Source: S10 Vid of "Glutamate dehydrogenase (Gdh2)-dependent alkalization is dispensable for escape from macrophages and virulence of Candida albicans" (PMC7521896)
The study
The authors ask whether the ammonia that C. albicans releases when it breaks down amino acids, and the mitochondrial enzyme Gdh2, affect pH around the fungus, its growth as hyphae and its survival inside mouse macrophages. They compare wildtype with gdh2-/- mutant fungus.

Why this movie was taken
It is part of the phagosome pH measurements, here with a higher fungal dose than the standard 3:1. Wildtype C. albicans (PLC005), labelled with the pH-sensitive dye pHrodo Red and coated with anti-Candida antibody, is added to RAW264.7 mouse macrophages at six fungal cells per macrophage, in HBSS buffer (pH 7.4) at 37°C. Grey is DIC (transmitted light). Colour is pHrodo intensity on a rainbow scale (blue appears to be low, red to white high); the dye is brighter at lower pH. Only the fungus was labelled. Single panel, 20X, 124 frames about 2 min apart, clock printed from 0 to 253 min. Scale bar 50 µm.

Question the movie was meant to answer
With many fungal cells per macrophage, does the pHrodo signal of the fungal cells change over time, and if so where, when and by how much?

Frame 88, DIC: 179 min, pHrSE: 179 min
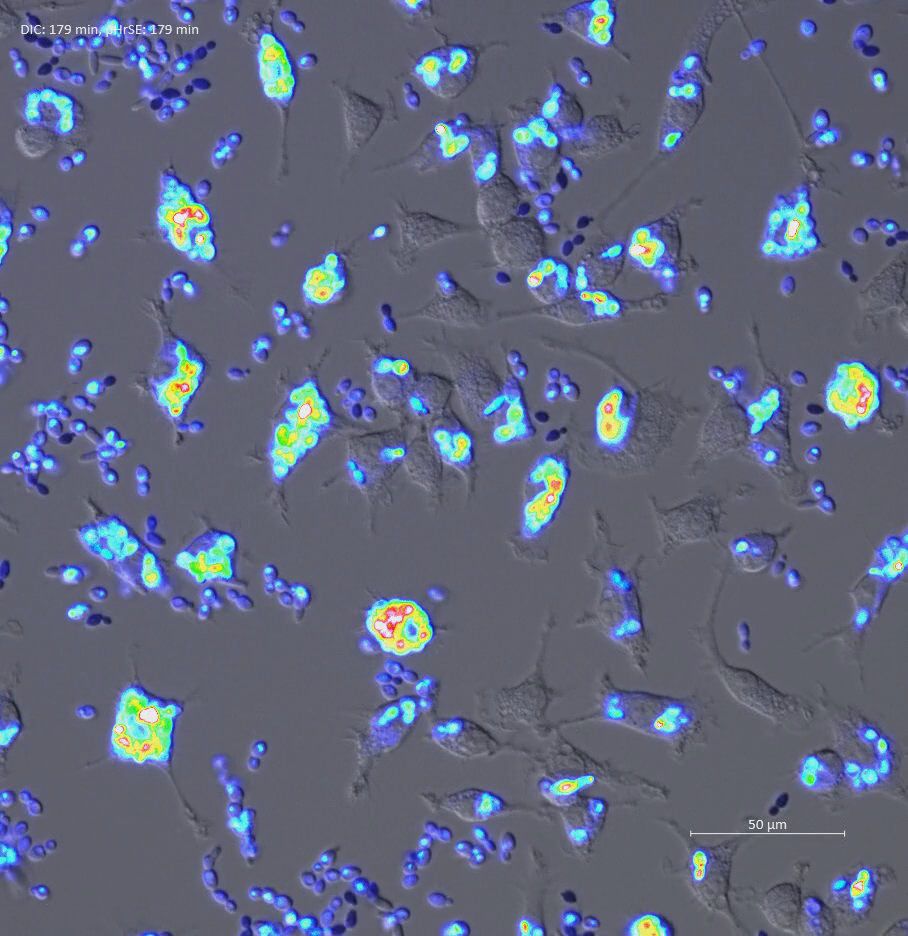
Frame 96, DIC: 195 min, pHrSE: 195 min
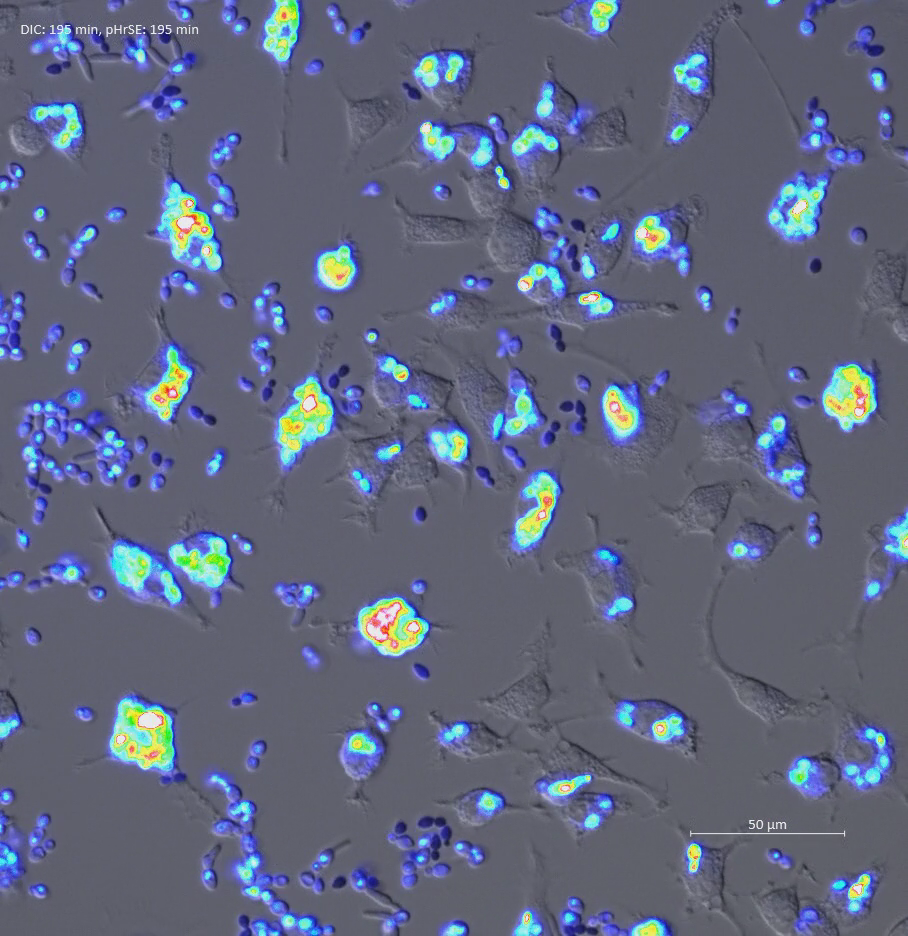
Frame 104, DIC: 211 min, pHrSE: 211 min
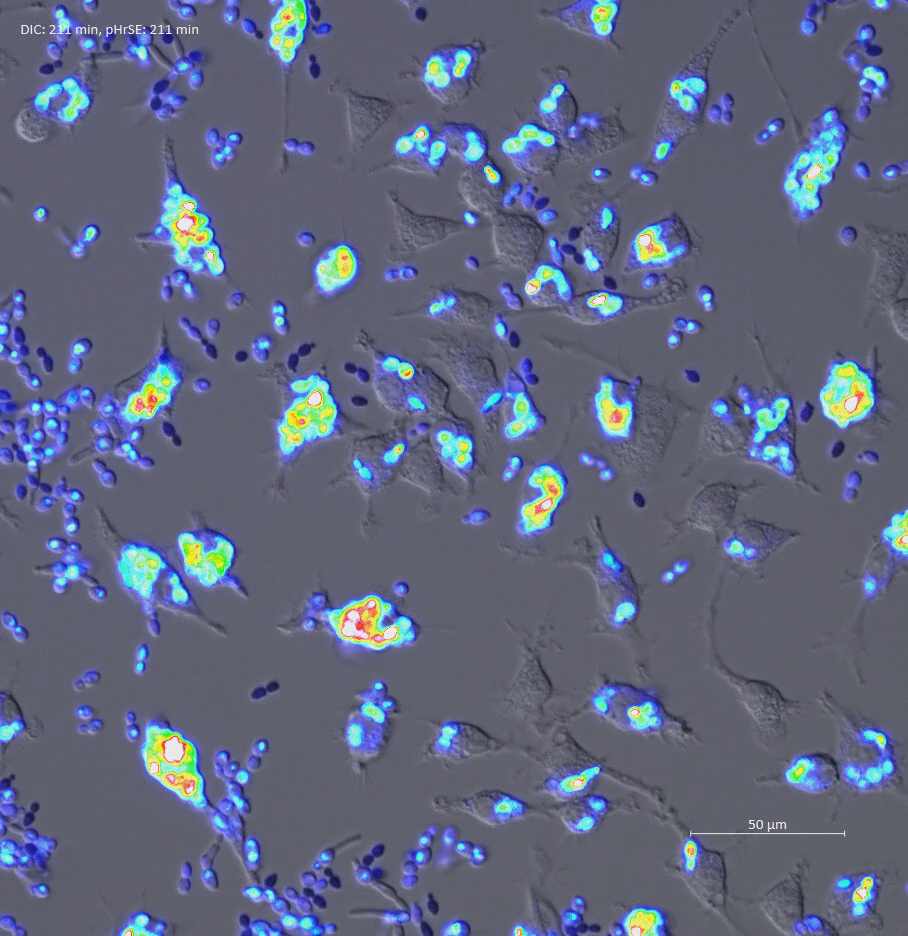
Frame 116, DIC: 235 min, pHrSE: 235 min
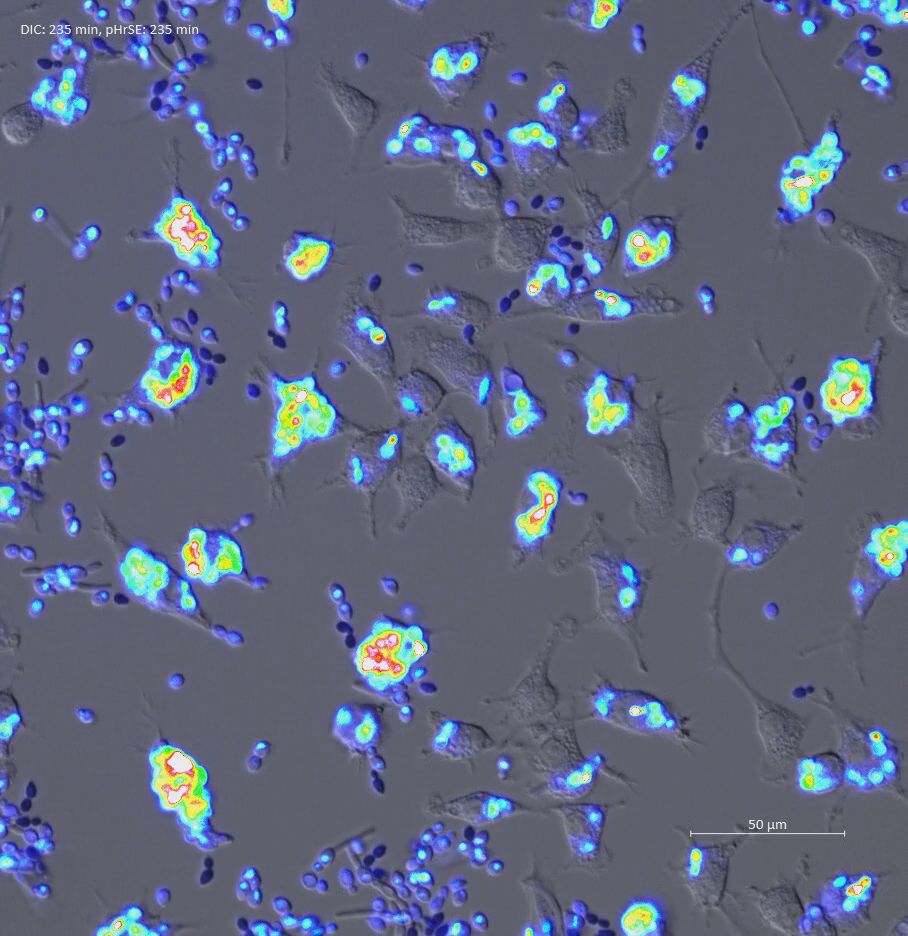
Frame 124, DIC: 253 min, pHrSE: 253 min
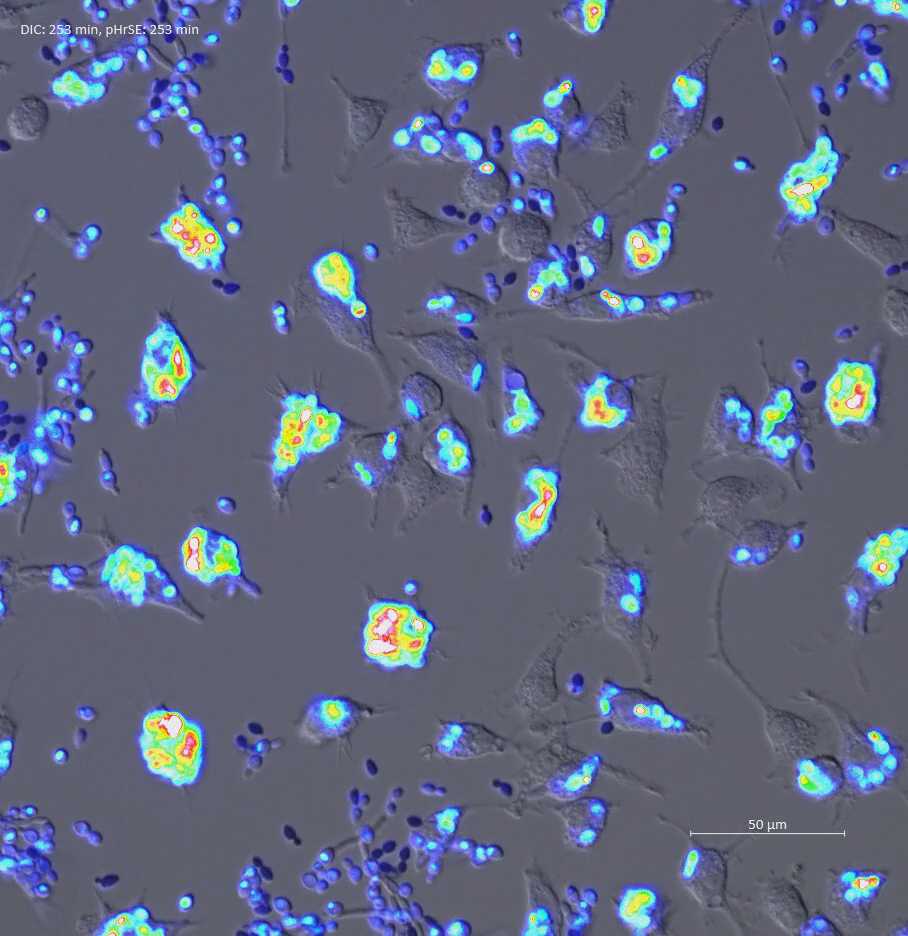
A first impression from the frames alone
Two separately visible yeasts in what looks like one macrophage diverge in pHrodo signal. Seen: two narrow, well separated fungal cells overlie apparently the same macrophage. Both are near low-to-mid at frame 85. One passes mid by about frame 92 and reaches the high or top range by frames 104-120. The other stays mostly low-to-mid. Because they do not overlap, stacking cannot explain the difference, and they share the medium and apparently the cell. Inference: individual phagosomes in one macrophage may mature or hold pH independently, perhaps because one fungus resists acidification or one phagosome is not sealed. Different dye loading could set different levels, but it does not by itself explain why only one rises. The notes do not describe this pair, and it avoids the main confounder of the packed loads.

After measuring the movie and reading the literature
Late-swallowed yeast brightens, chiefly in its bud
In one macrophage with two yeasts, the yeast that turns red had been swallowed about 50 minutes after the other, only its bud reaches the red range, and summed signal rises two- to three-fold in both halves of both yeasts, so the pair does not show two compartments holding different acidity.

What cannot be tested comes first. The movie has one pH-sensitive colour, a display rainbow rather than raw intensity, and no usable pre-uptake baseline for the yeast that brightens. Causes are therefore inferred, from one pair in one macrophage.

Seen: two separated yeasts lie in what looks like one macrophage, and one of them, B, gains a yellow-to-red spot while the other, A, stays cyan to green. That much of the observation holds.

Two parts of its reading do not. First, the yeasts do not share a history. A entered around frames 51-60, whereas B was still at the rim in frames 68-79 and moved in about frames 79-85. Frame 85 is B's first minutes inside. A newcomer rising beside an older resident is expected: the paper plots such a rise for a single yeast (Fig 6B), and yeasts eaten successively by one RAW264.7 macrophage are known each to run their own maturation sequence (PMC4324242). S11 gave one similar pair in the one other movie where a pair was followed.

Second, it is not true that only one yeast rises. Both are mother-bud doublets. By peak colour the red belongs to B's bud alone (0.34 to 0.79), while B's mother ends at 0.26, below A. By summed signal all four halves rise: A 2.5- and 1.9-fold, B's bud 2.9-fold and B's mother 2.7-fold. B's bud was already brighter than its mother at the start. Similar multiplication from unequal starting levels is what unequal dye with shared acidification predicts. Unequal halves also occur outside macrophages: one free doublet, in four of four frames, has one navy and one cyan half. In S8 Fig a few yeasts stay red-white after ionophores should have equalised pH.

Several measurements speak against this reading. Half-means and peaks rise more in the bud (1.9x, 2.3x) than in the mother (1.4x, 1.2x). B's final gap of 0.53 is larger than any early gap in 224 object-frames (maximum 0.43; only 1% above 0.3). The projected length of B correlates positively with bud brightness (0.54, 35 frames), so tilting, which I first suspected, is not supported. A second internalised doublet also ends with a red bud on a paler mother, though its bud comes into focus on the way. A change specific to buds is thus not excluded.

I put staggered uptake plus unequal starting brightness at about 75%, two phagosomes with different pH at about 8%. Nothing new is left beyond one uncalibrated example; interest is low.

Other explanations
Different pH held by two phagosomes: for, B's bud far exceeds A; against, B's mother does not, sums rise in 4 of 4 halves, uptake was staggered. About 8% as main cause.
Bud-specific change (bud wall damage, dying bud, tight phagosome): for, peak and mean rise more in the bud; a second internalised doublet shows its bud going from about 0.23 to 0.81, frames 85-124, while its mother stays pale green; against, in that doublet the bud visibly comes into focus about frame 101, and similar summed folds in B; no viability signal. About 7%.
A only bound or unsealed: against, it stays within the DIC outline and its signal rises about two-fold. About 4%.
Two overlapping macrophages: for, a neighbour abuts from frame 76; against, both yeasts move with one outline in frames 86-124. About 3%.
Tilt or stacking as main cause: length test came out against it. About 3%.
Display: JPEG noise cannot make a smooth multi-frame rise, but the broad cyan band (many pixels at 0.15-0.30) can hide a rise in the mother.

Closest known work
Nearest: PMC4324242 (opened, keyword passages): in RAW264.7, yeasts engulfed one after another by the same macrophage each go through comparable Rab5-then-Rab7 steps, and uptake is asynchronous. Same: staggered uptake gives staggered maturation. Differs: Rab markers, efg1 mutant, no pHrodo. Left as new: nothing beyond one uncalibrated pHrodo example.
PMC7521896 (source, opened in part): single-yeast rise after uptake, Fig 6B.
PMC6134096 (opened): ratiometric C. albicans phagosome pH; individual phagosomes differ and flash during hyphal growth.
PMC9302974 (opened): stochastic phagosomal acidification with Cryptococcus; not within-cell pairs.
PMC9512794 (search abstract only): single-phagosome kinetics coupled to motility.

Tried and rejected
Whole-yeast divergence: rejected after measuring halves. Both inside with equal history at frame 85: rejected by back-tracking. My first statement that only half of B rises: withdrawn, the mother's summed signal also rises 2.7x. Tilt as a contributor at onset: not supported by the length test. Automatic asymmetry count: gaps above 0.3 in 1% early (n=224) and 4% late (n=136), which neither shows nor rules out a rise with time. False 'white' readings on pale cells were replaced by reading by eye.

